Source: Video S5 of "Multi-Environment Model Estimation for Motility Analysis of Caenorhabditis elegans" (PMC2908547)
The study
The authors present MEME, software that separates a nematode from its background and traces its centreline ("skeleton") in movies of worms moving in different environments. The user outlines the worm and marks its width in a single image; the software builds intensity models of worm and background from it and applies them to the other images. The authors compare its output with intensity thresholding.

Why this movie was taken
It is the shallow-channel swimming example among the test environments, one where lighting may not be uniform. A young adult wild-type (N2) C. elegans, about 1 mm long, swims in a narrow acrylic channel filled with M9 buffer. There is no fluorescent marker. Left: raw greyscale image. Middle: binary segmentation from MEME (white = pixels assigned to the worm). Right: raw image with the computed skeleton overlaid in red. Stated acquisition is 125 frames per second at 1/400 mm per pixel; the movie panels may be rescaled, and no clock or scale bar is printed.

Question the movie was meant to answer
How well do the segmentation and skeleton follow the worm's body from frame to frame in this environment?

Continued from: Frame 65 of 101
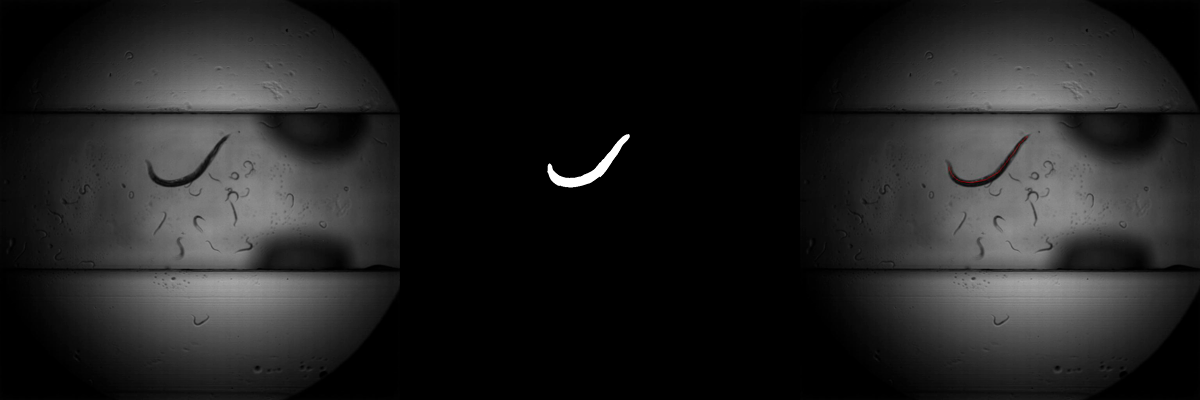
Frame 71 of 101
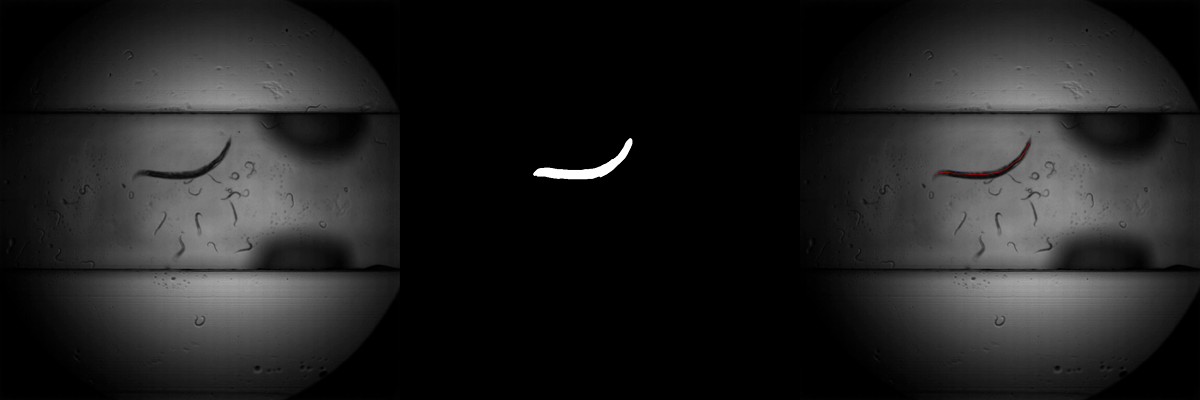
The worm is starting another change of side at its head end while the current bend travels through midbody into the rear. From frame 66 the left tip hooks outward while the front third is still curved inward. Only then, mainly from frame 68, does the front third swing out, flatten and begin to arch the opposite way. In other work, head muscles are driven by nerve-ring motor neurons such as SMD, whose activity follows head bending (PMC6010301), and which are separate from those of the ventral cord, so the head could probably switch first and the body follow. The strongest curvature passes from about a fifth of the way along the body to just behind its middle, and the nearly straight rear curls to the midbody's side, so its inner muscle is probably now active.

Frame 69 resembles frame 40, supporting the 29-frame cycle. Between those two postures the body has advanced a little over a tenth of its length, partly toward the lower wall.

The mask reduces the hooked tip to a thin stub, then recovers it by frame 70. Its lower midbody step keeps its position along the channel, consistent with a software boundary.

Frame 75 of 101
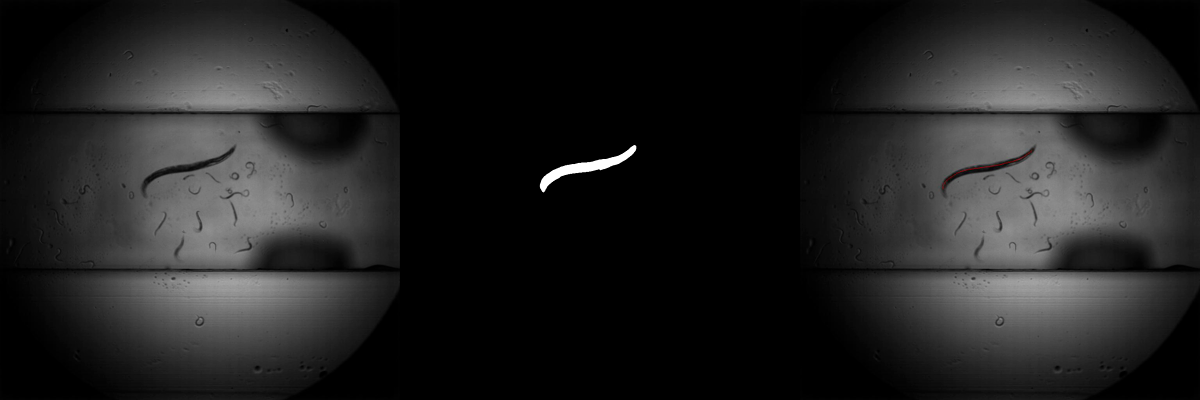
The worm is turning its C into a shallow S as a new bend, started by the left tip's hook, grows into the front third. The tip swings steadily by about a sixth of a body length, and the front arches behind it. Muscle on the new inner side is probably shortening there, while relaxation and elastic recoil straighten the midbody and flatten the old bend, which persists in the rear.

The point where curvature changes sign has reached about midbody, roughly nine frames after the tip first hooked. Half a body length in just under a third of a cycle gives a wave of about one and a half body lengths over the front half. Both tips move sideways against the midbody and shift slightly rightward, as at this phase last cycle. This is rocking on top of slow travel, since the body now lies about a tenth of its length beyond its place at frame 46.

The mask and skeleton again stop short of the hooked tip, missing about 7% of the body, as in frames 15 and 45, so they understate head bending just as the new bend forms.

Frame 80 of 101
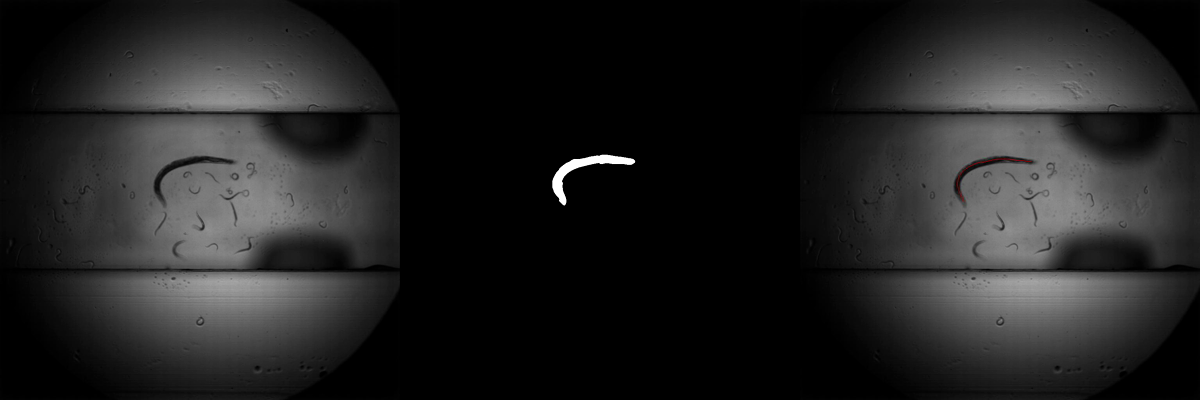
The worm is carrying its front bend to full depth while the rear gives up the old one, closing the shallow S into a C. The left tip keeps turning inward, so the front turns past a right angle; inner muscle there is probably still shortening. The right end swings steadily to the same side, is nearly straight by frames 78–79, and tilts past straight at frame 80. Recoil could straighten it, but going further suggests that inner muscle is becoming active there, though drag could contribute. The midbody moves opposite to both ends.

The curvature reversal takes about nine frames to pass from just behind the head tip to midbody and about six more to approach the tail. The bend therefore speeds up as it runs back. Averaged over the body this delay implies a wave of one and a half to two body lengths, though recoil at the free tail may exaggerate the speed there.

The posture matches frame 51, supporting the 29-frame cycle, with a further advance of about a tenth of a body length. The mask gains a thin left stub at frame 79, wider by frame 80, so the skeleton's apparent tip growth is partly recovered segmentation.

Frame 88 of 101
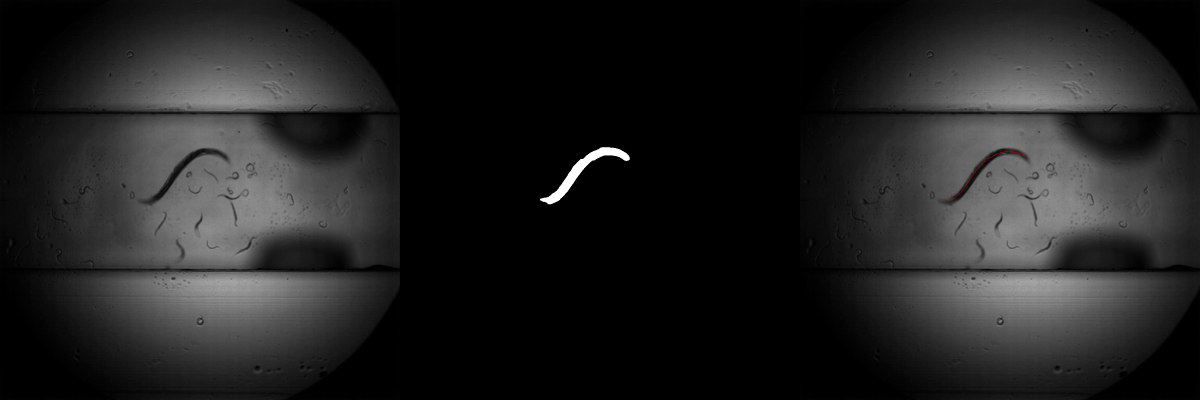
The worm is switching its head to the other side while its rear completes the old bend, ending the third cycle. The left tip hardly moves until about frame 83, then the front third straightens, and the tip sweeps outward fastest between frames 85 and 87, hooking past straight. Muscle on the former outer side is probably now contracting there. The rear instead goes on curling until about frame 87 or 88. In other work, muscle activity peaks about an eighth of a cycle before the bend does (PMC4277086), so the rear's inner muscle was probably most active some four frames earlier. This is the posture of frames 30 and 58–59, so the 29-frame rhythm has held. The tip's reach again reflects uncurling, but from frame 59 to 88 the body itself advances about a tenth of its length.

Small neighbours beneath the worm bend on their own: one eases from a C toward a shallower, wavy shape while another stays tightly coiled. About a fifth to a quarter of the worm's length, they are young larvae, not debris.

The mask still excludes them, but cuts notches into the front around frame 85, where the head passes over one, and reduces the tip to a thin stub.

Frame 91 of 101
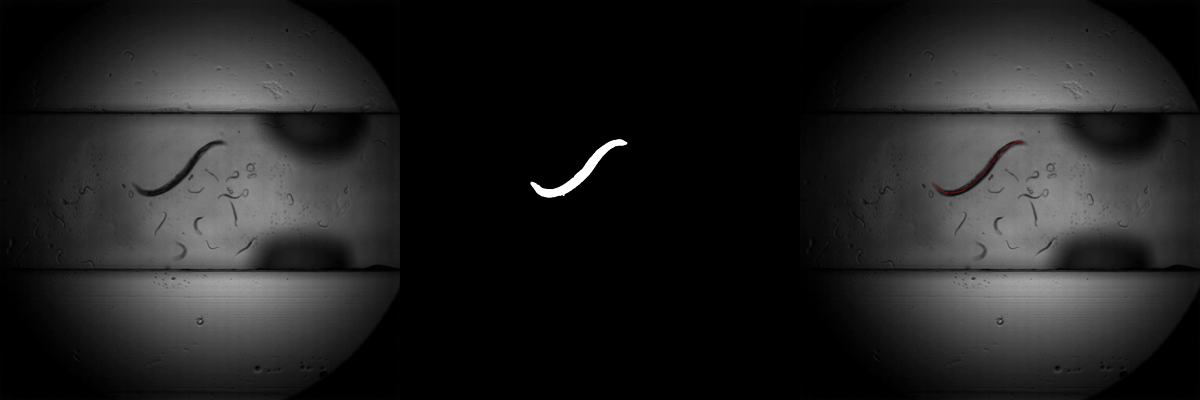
The worm is opening its fourth cycle, building a new front bend while the old, opposite bend runs off its rear. The left tip swings to the new side by about a seventh of a body length and the front third curves behind it, so inner muscle there is probably shortening. The old crest slides rearward by about a ninth of a body length and flattens as the right end uncurls, probably through relaxation of its inner band plus elastic recoil. Both ends sweep the same way while the midbody moves against them, as in frames 58–61, so the 29-frame rhythm persists, and the body is about a tenth of its length farther on than at frame 62.

The larvae keep changing shape independently of the adult. One coiled beneath its midbody turns from an open ring into a compact, dark coil as the adult's body sweeps toward it, either rolling edge-on or winding tighter.

At frame 90 the mask briefly fuses the head tip to a small ring-shaped object, probably a coiled larva, and the skeleton follows it, giving a false head extension. It recovers by frame 91.

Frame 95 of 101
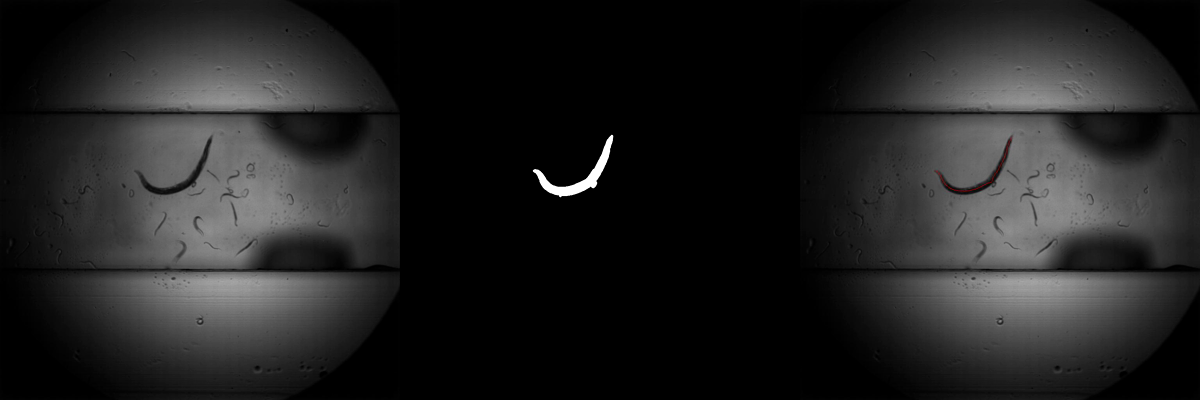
The worm is passing its front bend into midbody while the last of the opposite bend leaves the tail, so the S opens into a broad C. The trough moves rearward by about an eighth of a body length. The right end uncurls and is nearly straight by frames 93–94, then the rear begins to lean to the front's side. Inner muscle is probably shortening through midbody as the tail's old inner band relaxes, with recoil and drag helping.

The left tip sweeps on to the new side, then its extreme end starts to hook outward by about frame 95. The same hook began at frame 66, so the head is probably starting its next switch on the 29-frame schedule. The rear tip's shift toward the head comes mainly from the closing C.

The midbody's sideways stroke runs into the coiled larva beneath it and pushes it ahead, still coiled. From frame 92 the mask takes this larva in as a squarish bump, and the skeleton is drawn into a small kink beside it, so midbody bending is slightly distorted although the main curve is followed.

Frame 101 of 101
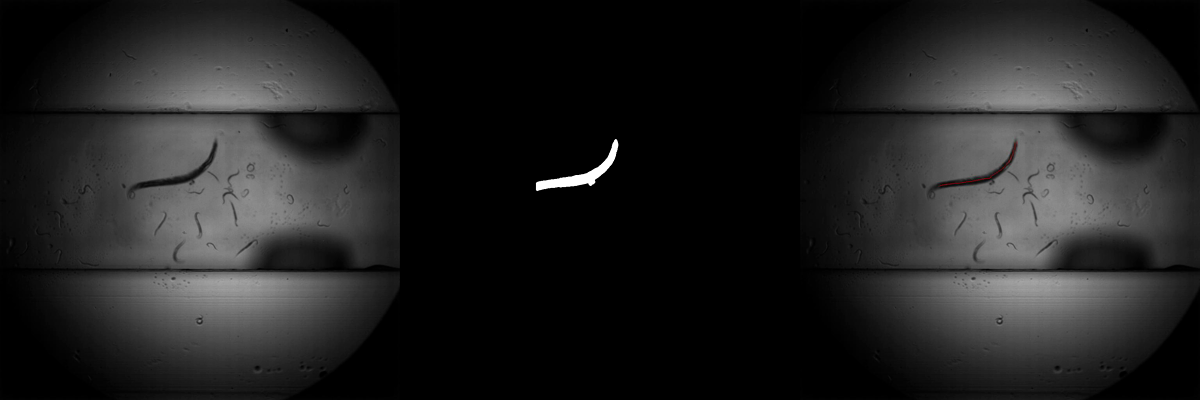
The worm is switching sides at its head for the next half-cycle while its rear completes the old bend. The left tip hooks outward first; the front third then swings steadily across and straightens, and by frame 101 the hooked tip and a nearly straight front lead into a curled rear. Former outer-side muscle is probably shortening at the tip, with relaxation and recoil straightening the front. The rear curls further, mainly until frame 98, so its inner muscle probably stays active after the head has switched.

This repeats frames 66–72, so the movie holds about three and a half cycles in a steady 29-frame rhythm. At 125 frames per second that is about 4.3 Hz, roughly twice usual swimming, so skipped frames remain likely. Since frame 1 the body's centre has moved about a third of a body length, headward and somewhat toward the lower wall, or nearly a tenth per cycle. The larva beside the midbody moves back as the stroke reverses.

From frame 98 the mask cuts the head squarely behind its pale hook, by frame 101 losing about a tenth of the body, so the skeleton misses the hooked tip just when it signals the switch. The mask had reached past that place at frame 90, so weak contrast in the fast-moving head is a likelier cause than a fixed boundary.

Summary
The adult worm swims forward by passing alternating bends from head to tail. Body wall muscle probably shortens on one side while the other relaxes; in other work, cholinergic and GABAergic motor neurons coordinate this. The wave pushes against viscous drag, with midbody and ends moving oppositely.

Bends run from the left-hand head to the right-hand tail throughout; the rounded, pale left end, the needle-like right end and headward travel all agree. The S of frame 1 becomes a C by about frame 9, reverses to a shallow S by 15 and forms the mirror C by 24. The sequence repeats about every 29 frames (frames 30, 59, 88), giving three and a half cycles. The full wave is about 1.8 body lengths. At matching phases the body advances about a tenth of its length per cycle, a third in all, while its axis tilts by about 20 degrees toward the lower wall and its bends are deeper on that side, a gentle turn.

At 125 frames per second the cycle would last 0.23 s, or 4.3 Hz. The same study's worm swimming in a drop of the same buffer takes 14 frames at 28 per second, or 2.0 Hz. Storing every second frame here would give about 2.2 Hz, so that is the likeliest explanation, though the movie cannot prove it.

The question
Partly answered. The mask and skeleton follow the main body curve through every posture, excluding the channel walls and most neighbouring larvae; frames 5, 11 and 40 show good fits.

The ends are less reliable. The mask misses 6–11% of the body at the head in frames 15, 45, 75 and 101, often when the hooked tip signals a change of side. It adds a false tail hook around frame 30, where the tail touches a larva, fuses the head with a ring-shaped object at frame 90, and from frame 92 takes in a coiled larva that kinks the skeleton. Small steps in its outline recur at evenly spaced places in the field, suggesting block-wise processing.

Beat timing and the main midbody bending before frame 92 look trustworthy; head and tail angles less so. No manual tracing or thresholding result is shown here, so accuracy against those cannot be stated.

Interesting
1. The head tip hooks to the new side before the front third follows (frames 36–40, 66–71). Head motor neurons could lead the rhythm, with the body following through stretch feedback; other work also finds rhythm generators farther back (PMC5780042). The order is clear; the mechanism is a guess. Calcium imaging of head and ventral cord neurons, with local optogenetic silencing, could test it.

2. The bend speeds up as it runs back. It takes about ten frames to reverse from just behind the head tip to midbody, but about six from there almost to the tail, in all three full cycles. Neural delays could differ along the body, or recoil and low drag at the free tail could hurry the rear. I am fairly sure of the difference, less so of its size, because rear bends are shallow. Curvature maps in fluids of different viscosity would help.

3. The small neighbours are living larvae. They bend independently, and at least one beats at about the adult's 29-frame period. One outside the lower channel wall slowly goes from a C to an S to a ring, suggesting liquid there too. At a fifth to a quarter of the adult's length they fit the first larval stage, about 0.2 mm at hatching (PMC10939432). The adult strikes some of them, so its strokes are not made in clear liquid. Repeating the swim in a larva-free channel would show whether that matters.

